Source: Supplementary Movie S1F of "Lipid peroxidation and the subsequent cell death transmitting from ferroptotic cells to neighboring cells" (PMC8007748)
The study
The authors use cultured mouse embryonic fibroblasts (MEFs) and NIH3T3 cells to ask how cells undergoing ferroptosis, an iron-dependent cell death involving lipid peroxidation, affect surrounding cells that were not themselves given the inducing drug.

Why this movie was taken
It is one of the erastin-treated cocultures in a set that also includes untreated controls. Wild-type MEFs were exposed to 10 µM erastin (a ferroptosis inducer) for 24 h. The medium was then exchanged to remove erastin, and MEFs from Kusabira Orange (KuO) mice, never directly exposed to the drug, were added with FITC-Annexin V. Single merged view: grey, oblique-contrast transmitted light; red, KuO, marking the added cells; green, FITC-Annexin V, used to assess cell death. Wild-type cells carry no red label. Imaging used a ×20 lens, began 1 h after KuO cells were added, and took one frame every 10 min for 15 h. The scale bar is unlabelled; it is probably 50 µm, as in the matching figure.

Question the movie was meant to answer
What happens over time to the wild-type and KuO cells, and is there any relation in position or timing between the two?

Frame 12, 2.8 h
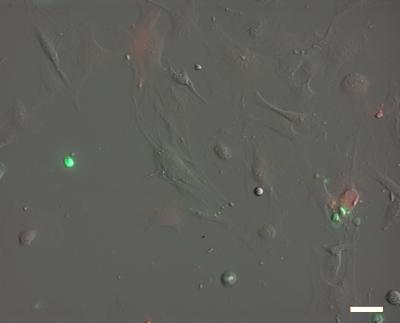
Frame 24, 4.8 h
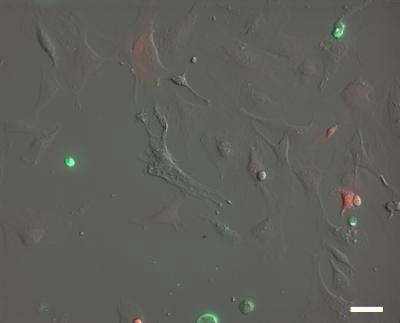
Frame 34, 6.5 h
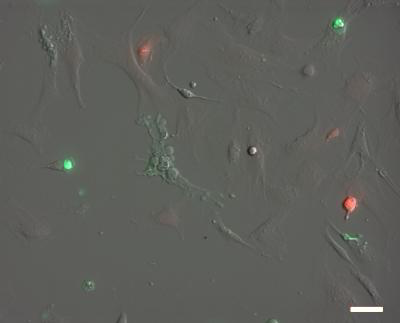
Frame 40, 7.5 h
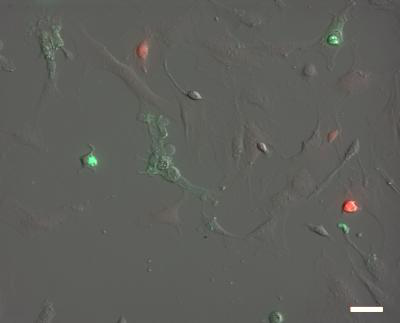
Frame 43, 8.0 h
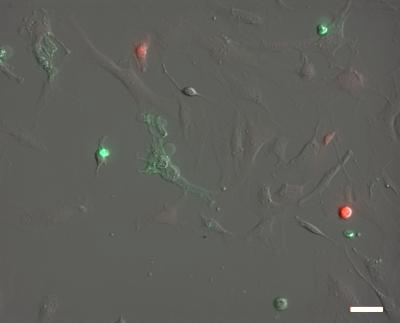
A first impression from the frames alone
KuO cells round, become vacuolated and detach while remaining Annexin V-negative for hours. Seen: the large cell is spherical by 8.0 h, patchy by 11.2 h, has KuO-excluding inclusions by 12.2 h and drifts by 13.8 h. The fan-shaped cell is compact by 10.0 h, shows dark inclusions at about 14.5-16.0 h and drifts from 15.3 h. The small cell is a bead by 9.8 h. None gains clear Annexin V and all keep KuO. The wild-type cell that dies does the reverse: it balloons and labels while still anchored. Known: ferroptotic rupture should let Annexin V in, and a freely soluble fluorescent protein should leak. Inference: bystander cells may enter a distinct state of adhesion loss and vacuolation before, or instead of, membrane failure. An Annexin V endpoint would miss it, and washing would remove such cells. Only three cells support this.

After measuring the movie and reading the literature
Added cells round up and detach, visibly unlabelled
Three untreated fibroblasts lying among cells killed by ferroptosis shrink into balls, two of them clearly turn blistery, and all come loose without visible death-stain uptake, which the authors show and call dying, but one such ball was already floating at the first frame.

Three orange fibroblasts, never given the drug but seeded among erastin-treated ones, round up, loosen and float away; two are clearly blistered. The tests needed to say why, namely an inhibitor, a lipid probe, a DNA dye and replating, are not in the file. Specificity is also shaky. A blistered, unlabelled orange sphere is already floating at 1.0 h, before any of the three rounds. At least three dim red spread objects remain at the end, so this is not every added cell.

For the three named cells the core record holds. They were spread for hours and then become compact at about 8, 9.7 and 10 h. The large and small ones leave in the same ten minutes with no stage movement, suggesting that medium motion carried off loose cells. Green signal in them after rounding is 8 units or less, with no trend, whereas a wild-type cell dying in the same field climbs from 2 to 32. Weaker label would be missed. Orange signal does not fall, within saturation limits. One detail fails: compression is too coarse to say that the inclusions exclude the orange protein.

S1C and S1D each add one cell with the same rounding and blistering, making five cells in three films; S1E is too crowded. None of about five orange cells in two untreated films does this, but the sample is small and chosen, and the paper's untreated still in Fig. S9E contains compact orange objects.

The authors already report the event: the legend says these three were dying and detached, and Fig. 6C marks them dead. What I did not find stated is that they lack visible Annexin V, the stated death assay. Their flow data show that bystanders can label, with Annexin-only cells rising from 5.09 to 9.66%, and DAPI-only cells from 0.855 to 2.86%.

The likeliest reading is an early, pre-rupture part of bystander death. In directly treated NIH-3T3 cells rounding occurs with membrane breakdown as the last step, and Annexin signal is reported late in ferroptosis. Bystander lipid peroxidation rises by flow, yet many compact orange objects in treated Fig. S9E look free of the lipid probe. Poor attachment or stress from the binding buffer is a serious rival. A survivable, vacuolated floating state resembling that after matrix loss is possible but untested. An unlabelled round wild-type cell nearby argues against anything bystander-specific.

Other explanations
1. Generic poor attachment, seeding damage or buffer stress (about 25%). Cells sat in Annexin binding buffer with 10% FBS. For: floating blistered KuO sphere at 1.0 h, compact KuO objects in untreated S9E, granular attached cells in untreated films. Against: the three cells here were spread for hours first; 0 of about 5 control KuO cells do this; a round KuO cell in untreated S1A re-spreads.
2. Living, vacuolated, detached state (about 15%). For: KuO kept, changing interior; giant vacuoles after matrix loss with actin disruption protect from anoikis (PMC11542918). Against: no re-spreading seen; inclusions precede detachment.
3. Already dead but not visibly labelled (about 10%). For: merged compressed video, detection limit about 8; flow finds DAPI-only KuO cells, 0.855 to 2.86%. Against: WT cells label progressively in the same field.
4. Apoptosis (about 5%). For: rounding, blistering. Against: early phosphatidylserine exposure expected, FITC flat.
5. Mitosis: rejected, hours long and no division.

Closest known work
Nearest: PMC8007748 (source, opened): same three cells, called dying and detached. Left as new: only the remark that they show no visible Annexin label for hours and blister.
PMC8167089 (opened, passages): erastin/RSL3 NIH-3T3; lipid oxidation precedes rounding, membrane breakdown last, Fer-1 sensitive. Differs: direct drug, PI not Annexin, one swelling bleb.
PMC10987646 (opened, passages): ferroptotic macrophages balloon before rupture; Ninj1-/- cells stay unruptured for hours. Differs: cell type, no bystanders.
PMC12500960 (opened, passages): Annexin signal rises at late-stage erastin ferroptosis. Differs: no bystanders.
PMC11947162 (opened, passages): contact spread of ferroptosis, blebbing used as death proxy. Differs: nothing on Annexin-negative floaters in passages read.
PMC11542918 (opened, passages): giant vacuole after matrix loss. Differs: no ferroptosis in passages read.
PMC11639682: search abstract only.

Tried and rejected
Stage drift as cause of detachment: rejected (field shift 0.1 px). Duplicate frames: none. FITC hidden by red: no rise above a limit of about 8 while WT labelling is followed. KuO-excluding inclusions: unmeasurable, chroma subsampled. Double-positive KuO cell in S1C: overlap. Specificity to long-attached bystanders: weakened by the blistered KuO sphere at frames 1-8. Specificity to erastin wells: not established. Literature search limited to titles and abstracts.

